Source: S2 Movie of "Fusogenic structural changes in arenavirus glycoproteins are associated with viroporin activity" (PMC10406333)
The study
The authors track single fluorescent virus particles carrying the entry glycoproteins of arenaviruses or other viruses in live cultured cells, and test what happens to the virus membrane and contents during entry.

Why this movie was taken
It shows a comparison virus, an HIV-1-based particle carrying influenza A virus (WSN strain) surface glycoproteins, on human lung epithelial A549 cells. Particles were bound in the cold and entry was started by warming to 37°C. Particles carry two markers inside: free mCherry (red), a content marker that can leave through a large enough opening, and YFP-Vpr (green), which is associated with the viral core and dims in acid. Overlap looks yellow. One merged panel; the cell itself is not labelled. The methods give maximum projections of 4 planes 1.5 µm apart, every 6 s. The printed clock runs 00:00 to 10:00, apparently min:s; whether zero is the moment of warming is not stated. Scale bar 5 µm.

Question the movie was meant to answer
How do the red and green signals of a single particle behave over time, and does either change?

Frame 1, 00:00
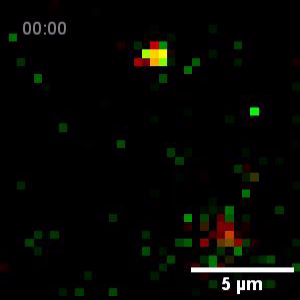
The system is an engineered virus meeting a lung epithelial cell: an HIV-1-based particle carries influenza glycoproteins, so hemagglutinin handles binding and fusion. In influenza entry generally, hemagglutinin binds sialic acid, the cell endocytoses the particle, and endosomal acid refolds hemagglutinin so that it merges the viral and endosomal membranes. Two internal markers report on this. Free mCherry should escape into the cytosol once a fusion pore is wide enough, while YFP-Vpr should stay with the core. Because YFP dims in acid, it also tests whether protons cross the viral membrane before fusion; a pore to the neutral cytosol should then restore it. Loss of mCherry alone would suggest fusion, whereas loss of both could mean lysis, bleaching or departure from the imaged planes.

At clock zero, the upper particle holds both markers strongly in one compact spot, so its contents are retained and its interior is probably not strongly acidic. The lower, more diffuse object is mostly mCherry with little YFP-Vpr; it could be an acidified or poorly labelled particle, a loose cluster or cell autofluorescence. Scattered single-pixel YFP signals are probably noise. With the cell unlabelled, one frame cannot show whether the upper particle is on the surface or already in an endosome.

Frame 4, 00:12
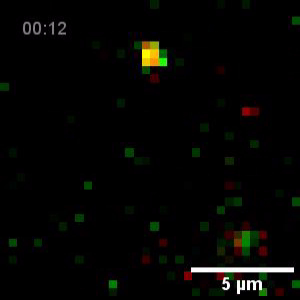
The influenza-pseudotyped particle near the top still holds its contents, with no sign of fusion or acidification over these 12 s. Free mCherry and YFP-Vpr stay together at high signal in one compact spot, so no pore wide enough to release mCherry has opened and the core is probably still near neutral pH. The particle shifts by less than about half a micrometre, which fits a particle held at the membrane or in a slow-moving early vesicle; this cannot separate the two.

The lower object becomes less mCherry-dominated and YFP-Vpr is relatively stronger by 00:12, but its few dim pixels change from frame to frame, so this is not evidence of mCherry release or of re-neutralisation. One correction: the brightest isolated YFP pixel, right of centre, may not be noise, because signal recurs there, first YFP, then both markers, then mCherry. It is probably a faint particle whose marker ratio is too noisy to interpret.

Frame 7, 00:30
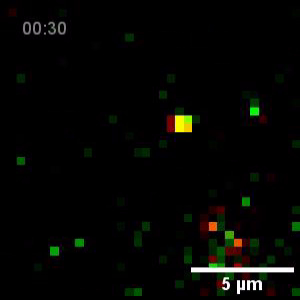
The cell is now probably hauling the influenza-pseudotyped particle along a microtubule inside an endocytic vesicle. The particle stays almost in place until 00:24, then by 00:30 it has moved about 3.5 µm toward the lower object, an average of at least 0.6 µm/s. The faint particle to the right barely shifts, so stage or whole-cell drift is unlikely. This speed fits dynein- or kinesin-driven transport and is faster than typical actin flow, which tips the earlier surface-or-vesicle question toward a vesicle. A single jump could still be a detached particle moving freely, and without a cell marker its direction relative to the nucleus is unknown.

The cargo arrives intact: mCherry and YFP-Vpr remain bright and together, so there is still no sign of content release or strong acidification inside the particle. In earlier influenza tracking, fast dynein-driven transport preceded the first acidification, and this order would fit here.

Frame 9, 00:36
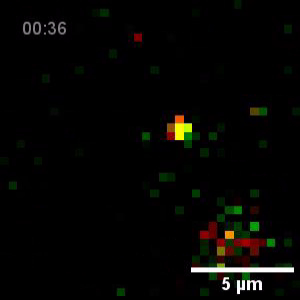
The vesicle probably carrying the influenza-pseudotyped particle has paused after its fast run. Between 00:30 and 00:36 the particle shifts by only about 0.3 µm, about a tenth of the previous step. Stop-and-go motion is typical of endosomes whose motors detach, stall or pull against each other. The halt also argues against a particle drifting freely in the medium, though one that detached and quickly rebound the surface could look the same.

The particle still holds its contents: mCherry and YFP-Vpr both stay bright at its centre, giving no sign of a mCherry-releasing pore or strong acidification. The rim of the spot is richer in mCherry on one side and in YFP-Vpr on the other, but the two centres agree to within about 0.1 µm. That is no more than imaging noise or slight misregistration would give, so core and content have not visibly separated. The faint particle to the right and the diffuse lower object only flicker.

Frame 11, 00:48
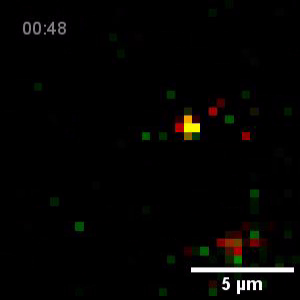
The virus-carrying vesicle, if that is what it is, stays in its pause, and the influenza-pseudotyped particle keeps its contents. The particle creeps only about 0.5 µm over 12 s, roughly 0.04 µm/s and close to the resolution of the tracking, which suits a tethered or corralled endosome rather than renewed motor-driven transport. mCherry and YFP-Vpr remain bright and together, so there is still no sign of a wide fusion pore or strong acidification inside the virus. Isolated mCherry signals nearby at 00:48 are probably noise: free mCherry released into cytosol should spread out of sight within a second or so.

The centres of the two markers stay within about 0.2 µm of each other and usually differ toward the same side, as a slight fixed misregistration plus noise would give. Content and core therefore still travel as one virion. The faint particle to the right is not visible at its usual place in these frames, and the lower object again fluctuates without a trend.

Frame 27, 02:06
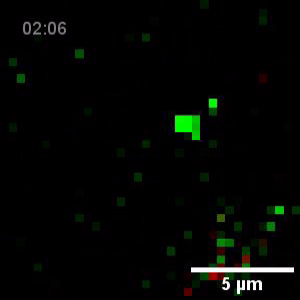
The influenza-pseudotyped particle has most likely fused with its endosome. It keeps full mCherry through 01:24 and has lost it by 01:30, within a single 6 s interval, while YFP-Vpr stays bright in almost the same place. Such speed suggests that hemagglutinin opened a pore wide enough for free mCherry to escape and dilute in the cytosol, leaving the core near the fusion site; in other HIV-based particles, content also leaves within about 5 s of the membrane being breached (PMC3739801). Lysis of the virus inside an intact acidic endosome fits less well: mCherry would stay trapped in the vesicle and YFP should dim. Departure from the imaged planes would remove both markers, and bleaching is too slow. One weak mCherry signal at the edge of the core at 01:36 is not sustained.

YFP-Vpr was on average about a fifth weaker from 00:30 to 01:24 than before the run, and from 01:30 to 02:06 it averages about a quarter stronger than just before release. That could be mild acidification followed by re-neutralisation through the pore, and a similar YFP rise accompanies fusion of other HIV-based particles (PMC4625717). mCherry also weakened by about a tenth after the run, however, so a focus change could explain part of the dip. No strong quenching precedes release, so the viral membrane probably let few protons in. The lower object shows no comparable transition.

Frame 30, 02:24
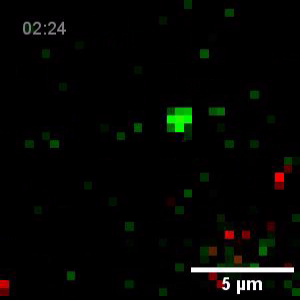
The influenza-pseudotyped core stays where its contents were lost. YFP-Vpr remains bright and compact through 02:24, with no mCherry returning, and the core drifts by only about 0.5 µm, little more than one pixel. A particle that had merely lost mCherry through flicker or focus should have regained it by now, so this supports lasting release through a fusion pore. The steady YFP-Vpr also suggests that the core sits in near-neutral surroundings. The marker has not dispersed, so most Vpr is still held together, though this cannot show whether the capsid is intact. Its slow creep probably reflects crowding in the cytosol or attachment to the endosomal membrane.

The mCherry signals that flicker at the right and lower-left edges are probably other particles or autofluorescent vesicles, since mCherry released into cytosol would not gather again into spots. A dim YFP-Vpr signal about 1–1.5 µm beside the core recurs, perhaps a second faint particle, but it is too weak to interpret.

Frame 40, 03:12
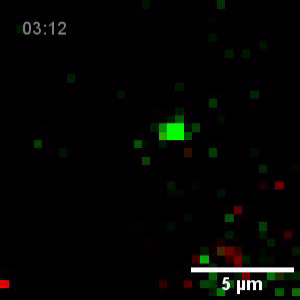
The influenza-pseudotyped core stays largely emptied of mCherry, but its release may be incomplete. A small mCherry signal reappears within the YFP-Vpr spot at 02:36, 02:48 and 02:54, is gone at 03:00, and leaves only a trace at the edge by 03:12. This is far from the sustained mCherry signal before 01:30, so fusion remains the best reading. Still, three returns in the same core soften my earlier argument that no mCherry comes back. In other HIV-based particles, part of a free content marker can stay inside a closed capsid after the membrane opens (PMC10832047), although another study blamed incompletely processed Gag for such remainders (PMC3739801). A residue flickering near the detection limit could explain these signals, as could YFP spill-over, noise or a passing autofluorescent vesicle.

YFP-Vpr stays bright and compact, so the core has neither dispersed nor entered a strongly acidic space. It moves only about 0.6 µm in 48 s, with no motor-driven run, which suits a core confined by crowded cytosol or still attached to the endosome. The diffuse lower object has meanwhile faded in both channels to well under half its level of the first two minutes, so slow bleaching of autofluorescence or a focus change affects it.

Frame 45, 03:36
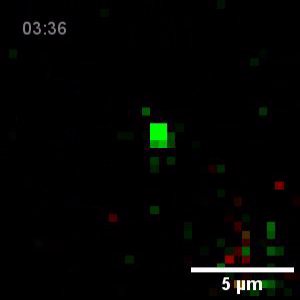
The influenza-pseudotyped core has kept YFP-Vpr, and a small mCherry residue there now looks more likely. One strong mCherry pixel appears within the YFP-Vpr spot at 03:30, after a weak one at its edge at 03:24, and is gone by 03:36. Such signals have now recurred at the core several times, while they are rare in the empty surroundings, so chance noise alone fits less well. Some mCherry may be trapped in a closed capsid, as reported for other HIV-based particles, though slight YFP spill-over adding to noise could look the same. Because the signal disappears within 6 s and the earlier sustained signal does not return, the main loss of content still fits fusion.

YFP-Vpr stays compact and bright, so there is no sign of core dispersal or strong re-acidification. The core creeps about 0.7 µm in 24 s, roughly 0.03 µm/s, which still suits confined or tethered movement rather than a motor-driven run.

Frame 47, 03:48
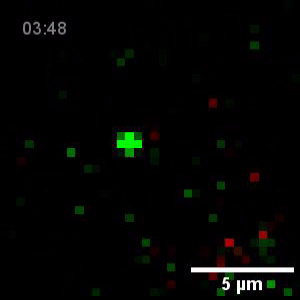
The cell is now moving the influenza-pseudotyped core faster, or has stopped confining it so tightly. The YFP-Vpr spot shifts about 0.7 µm and then 0.8 µm in roughly the same direction, largely sideways relative to the lower object, for about 1.5 µm in 12 s. At about 0.12 µm/s, this is several times the earlier creep but well below the run before fusion. The lower object makes no matching shift, so whole-cell drift is less likely, though it is too diffuse to be a firm reference. The core may be carried by a motor, directly or on an endosome remnant, but two steps could also come from diffusion or cytoplasmic flow, so "tethered" no longer describes it well.

YFP-Vpr remains compact and bright, so the core stays together without sustained acidification. No mCherry appears within it at 03:42 or 03:48, which fits lasting content release and gives the trapped-residue idea no further support. A faint mCherry signal nearby is probably noise.

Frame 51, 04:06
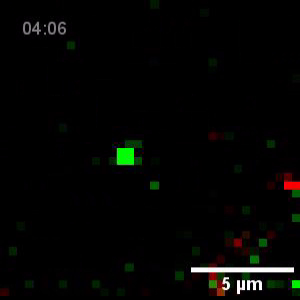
The cell is not carrying the influenza-pseudotyped core steadily in one direction, but it is not bringing it back either. The core pauses until 03:54, then moves about 0.8 µm over the next 12 s at an angle of roughly 60° to its earlier shift. It ends about 1.9 µm from where it was at 03:36, farther than at the pause. A pause and turn without retracing fits a core, or an attached endosome remnant, switching between tracks or drifting with cytoplasmic flow. Diffusion in looser cytoplasm could also do this, and so few steps cannot separate them.

YFP-Vpr stays compact and bright, so the marker remains with the core in probably near-neutral surroundings. The core gains a little mCherry at 03:54, and none is visible there by 04:00. A small trapped residue or noise could explain that, and lasting content release still holds.

A strong mCherry signal appears at the right edge at 04:06. It is probably a separate particle or vesicle entering the field, since cytosolic mCherry would not regather there.

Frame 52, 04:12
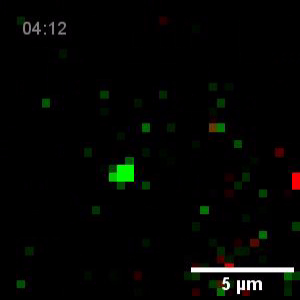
The cell lets the influenza-pseudotyped core keep moving along its new course. YFP-Vpr shifts about 0.8 µm in 6 s, which carries the core about 2.5 µm from its 03:36 position, over a path of about 3.4 µm in 36 s. This is a relocation at an average net speed near 0.07 µm/s, and no part of the earlier sideways shift is undone. It suits intermittent motor transport of the core or an attached endosome remnant, or cytoplasmic flow, better than jitter around a fixed tether. Whole-cell drift is unlikely, because the mCherry object at the right edge does not make the same shift.

No mCherry appears in the core, and YFP-Vpr stays bright and compact. This fits lasting content release, with the core marker still held together and no sign of strong acidification.

The mCherry object at the right edge persists in nearly the same place, which makes a real particle or vesicle likelier than noise. It carries little YFP-Vpr, so it could be an acidified particle, one lacking the core marker, or an autofluorescent vesicle. A faint signal with both markers nearer the core lies about 2 µm from the early faint particle and cannot be taken as the same one.

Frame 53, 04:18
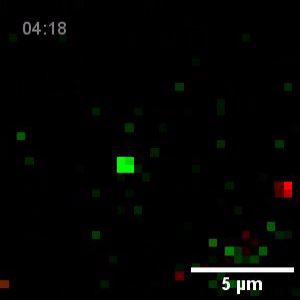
The influenza-pseudotyped core has ended its relocation. YFP-Vpr steps back about 0.4 µm, only part of the 0.8 µm it had just covered, so the core now sits about 2.2 µm from where it was at 03:36. A small step back at the end of a longer movement is expected from diffusion in crowded cytosol or a motor-bound remnant slipping; one step cannot tell them apart. YFP-Vpr remains compact and bright, its slightly smaller spot being within normal flicker, and no mCherry appears in it, so lasting content release still holds.

The mCherry object at the right edge has moved inward by roughly half a micrometre and now shows a compact spot with no visible YFP-Vpr. Its persistence and movement make noise very unlikely, but acidified virus, virus lacking Vpr and an autofluorescent vesicle all remain possible.

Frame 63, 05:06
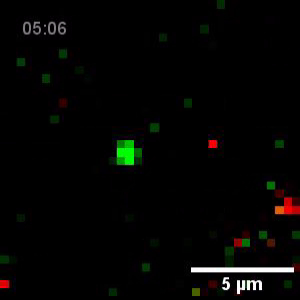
The cell now keeps the influenza-pseudotyped core almost parked, three and a half minutes after its contents were lost. YFP-Vpr holds its position through 04:42, then creeps about 0.6 µm away from the lower object by 05:06, far slower than its relocation before 04:12. The mCherry object at the right edge meanwhile drifts about 1 µm the opposite way, so whole-cell drift cannot explain both. Slow wandering with occasional larger moves suits a core confined by crowded cytosol or attached to an endosome remnant that is sometimes transported.

No mCherry is visible in the core in any frame of this interval, and YFP-Vpr stays bright despite changes in spot shape. Lasting content release therefore holds, with the marker still together in probably near-neutral surroundings. The small mCherry returns seen up to 03:54 have stopped for now, although YFP-Vpr is hardly dimmer.

The right-edge object keeps its mCherry in most frames but is hardly visible at 04:48, so it probably moves in and out of the imaged planes or of the field. Signal beside it carries some YFP-Vpr at 05:06, but one frame cannot distinguish a virus with dim Vpr from noise. The lower object still only flickers.

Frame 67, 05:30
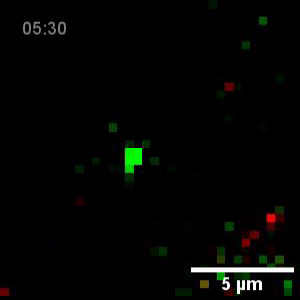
The cell keeps the emptied influenza-pseudotyped core almost parked. YFP-Vpr jitters by about one pixel (0.4 µm) with no clear run and stays bright and compact, while no mCherry returns to it. Lasting content release therefore still holds, with the core marker held together and probably in near-neutral surroundings.

The cell probably moves the mCherry object from the right edge toward the diffuse lower object, by roughly 1 µm in 24 s, while the core does not follow. Its mCherry dims and looks fragmented from 05:12, then partly concentrates again by 05:30, in a dotted line leading toward the lower object. Focus changes or a vesicle deforming, or several vesicles clustering, fit better than a second fusion, because mCherry persists and no bright YFP-Vpr core is left behind. YFP-Vpr appears within this object at 05:24 but not at 05:18 or 05:30, so a virus with dim Vpr remains possible and an autofluorescent endosome or lysosome is not excluded.

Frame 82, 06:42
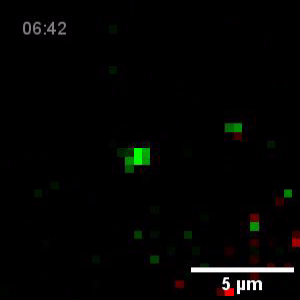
The cell keeps the emptied influenza-pseudotyped core parked, and the core still holds its marker about five minutes after content loss. Over 72 s YFP-Vpr jitters by a few tenths of a micrometre and ends only about 0.3 µm from where it began, so the core is probably corralled in crowded cytosol or still attached to endosomal membrane. The spot looks somewhat weaker and more spread at 06:42, but it was compact and bright at 06:30, so this is not yet evidence of Vpr loss or acidification. No mCherry returns, so lasting release still fits fusion.

A faint signal to the right of the core shows mCherry or both markers repeatedly at 06:00–06:42. It may be a dim particle that has not lost its contents, but it lies about 2 µm from the faint particle of the first minute, so it need not be the same one, and its ratio is too noisy to interpret.

The mCherry object that had moved toward the lower object is bright and compact near the right edge again by 06:00–06:12, so that inward movement was not sustained. By 06:30 mCherry is present at the right edge and near the lower object at once, so several vesicles or particles may be involved.

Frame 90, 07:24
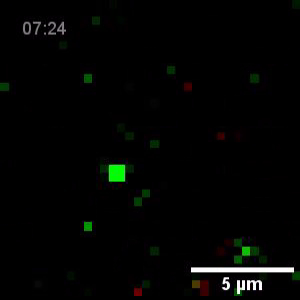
The cell still confines the influenza-pseudotyped core, although the core is no longer quite parked. YFP-Vpr ends about 1.3 µm from its 06:42 position, averaging only 0.03 µm/s, with most of the net shift in the last 18 s. Such slow wandering suits diffusion through crowded cytosol or a core on a sluggish endosome remnant better than a motor-driven run. No other object is steady enough in this interval to show whether movement of the cell contributes.

YFP-Vpr is weakest at 06:48–06:54, then recovers and is bright and compact from 07:06 through 07:24. The dip was therefore temporary, probably focus or noise, and not lasting marker loss. No mCherry returns to the core, so lasting content release still fits fusion.

At the lower object, YFP-Vpr strengthens at 07:24 beside weak mCherry. A single frame cannot distinguish re-neutralisation of a second virus from flicker or another particle entering focus.

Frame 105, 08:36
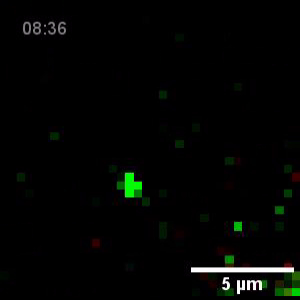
The cell still confines the emptied influenza-pseudotyped core, which keeps its marker about seven minutes after content loss. YFP-Vpr stays put at first, then creeps roughly 0.9 µm toward the lower object over the 72 s, about 0.01 µm/s. That is even slower than the earlier wandering, so hindered diffusion or attachment to a sluggish endosome remnant still fits better than motor transport. The YFP-Vpr spot changes shape but remains bright and compact, giving no sign of core dispersal or strong acidification. No mCherry is visible in it, which supports lasting release through a fusion pore.

The lower object does not sustain its YFP-Vpr rise: it is mostly mCherry by 07:48 and scarcely visible at 08:00, so flicker or focus explains the 07:24 signal better than re-neutralisation. Beyond it, at the field's edge, YFP-Vpr with weaker mCherry appears at 07:30 and 07:48, fades, and returns more strongly from 08:24. This may be another particle that still has some of its contents, but it is too incompletely seen to call fusion.

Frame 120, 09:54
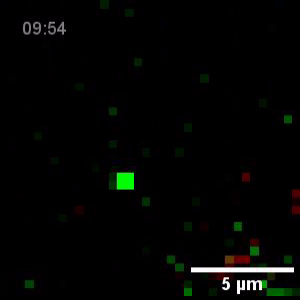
The cell still confines the emptied influenza-pseudotyped core, which keeps YFP-Vpr more than eight minutes after its contents were lost. The core first creeps slightly toward the lower object, then wanders about 0.8 µm the other way between 08:48 and 09:30 and partly returns, ending only about 0.4 µm from where it began. That fits corralled diffusion or a core on a nearly stationary endosome remnant. YFP-Vpr dips slightly at 08:48 but is bright and compact again by 09:00, so most of the marker remains together without sustained acidification. Its average is about a sixth below its level at 02–03:30. That could be slow Vpr loss, which in A549-derived cells removed the whole signal from other HIV-based cores within 15–20 min (PMC4625717), or bleaching or focus; near-saturated display probably understates it. No mCherry returns, so fusion with lasting release remains the best reading.

Elsewhere, mCherry-rich signals recur around the lower object and right edge through 09:54, although the lower object has faded to a fraction of its early brightness in both channels. Some slow bleaching or focal drift is therefore possible, but neither would have emptied the core in one step. The object at the lower edge brightens in YFP-Vpr to about 09:06 and then loses both signals together by 09:18, so it more likely left the field or focus than fused.

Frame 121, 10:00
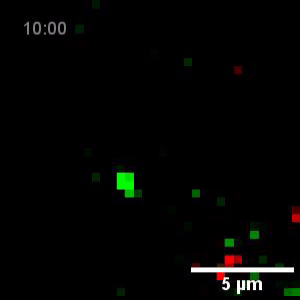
The cell still holds the emptied influenza-pseudotyped core in place, and the movie ends about eight and a half minutes after content loss with that state unchanged. YFP-Vpr occupies the same spot as at 09:54, with a weak extension on the side toward the lower object that is no larger than earlier flicker. No mCherry is visible in the core.

mCherry strengthens in the lower object and at the right edge over these 6 s, with little overlapping YFP-Vpr. This is within their usual fluctuation and does not identify them as virus, but it shows that mCherry-channel signal is still detectable elsewhere. Together with the bright YFP-Vpr of the core itself, this makes lost focus a poor explanation for the empty core.

For this one particle, then, mCherry is lost once, within 6 s and lastingly, while YFP-Vpr persists with at most a modest dip of about a fifth in the minute before release and a rise afterwards. That best fits hemagglutinin opening a wide fusion pore with little acidification inside the virus beforehand, although near-saturated YFP could understate the pH change.

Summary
Influenza hemagglutinin lets this HIV-based particle bind the lung epithelial cell. In influenza entry generally, endocytosis and endosomal acid then trigger fusion. At 00:00 the particle holds mCherry and YFP-Vpr together. It stays almost in place until 00:24, then moves about 3.5 µm by 00:30, probably carried in an endosome by a microtubule motor, and pauses with its contents intact. Between 01:24 and 01:30, within one 6 s interval, it loses mCherry, while YFP-Vpr stays bright in nearly the same place. This best fits hemagglutinin opening a pore wide enough for mCherry to escape and dilute in the cytosol, leaving the core behind. The core then wanders slowly, relocates about 2.5 µm along a bent path at 03:36–04:12, and does not go back; afterwards it stays within about 1.3 by 1.9 µm until 10:00. It keeps YFP-Vpr, which fades only slowly, and sustained mCherry never returns. The endosome, its pH and the pore are inferred, because the cell is unlabelled.

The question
For one particle, the movie answers clearly how the content marker behaves: mCherry is lost once, within 6 s and lastingly, while YFP-Vpr persists. Frames 00:00–01:24 show both markers, 01:30 shows the loss, and 10:00 shows that it lasts. Brief mCherry signals at the core at 01:36, 02:36, 02:48, 02:54, 03:30 and 03:54 do not restore it. Persistent YFP-Vpr argues against departure from the imaged planes or lysis inside an acidic endosome. YFP-Vpr changes only modestly: it averages about a fifth less from 00:30 to 01:24 than before, rises by about a quarter at 01:30–02:06, and later falls slowly by about a sixth from its peak. The study's companion Lassa movie instead shows YFP vanishing while mCherry remains, so strong acidification of the interior would have been visible here. The small dip could still be mild acidification or focus, and near-saturated display understates changes. Raw intensity traces from many particles are needed.

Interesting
1. The particle makes a fast run (00:24–00:30) and then pauses 54–60 s before losing mCherry. Motors may deliver the endosome to where it acidifies enough for fusion. Confidence in transport is moderate, and in a causal link low. Label microtubules and Rab5/Rab7, inhibit dynein, and compare release times.

2. mCherry briefly reappears at the core in 6 of 25 time points up to 03:54 and in none of the 61 after it, although YFP-Vpr is often as bright later. A residue may have been held in a closed capsid and then lost, since two-step loss of a content marker is reported for other HIV-based particles (PMC10832047). Incompletely processed Gag is another proposed source of a residue (PMC3739801), and YFP spill-over or noise could look similar. Confidence that the signals cluster early is moderate, and in the cause low. Image YFP-only particles for spill-over, and add a capsid label to compare its loss with the last mCherry signal.

3. The core keeps most YFP-Vpr for about 8.5 minutes after release, and alternates slow wandering with one relocation. It may be corralled by crowded cytosol or attached to an endosome remnant that is sometimes moved. Other HIV-based cores in A549-derived cells lost all YFP-Vpr within 15–20 min of fusion (PMC4625717), so the slow fall here may be early shedding, bleaching or focus. Confidence is high for marker persistence, moderate for confinement after 04:12 and low for the causes. Co-image endosomal membrane and capsid, track faster in three dimensions, and disrupt actin or microtubules after release.

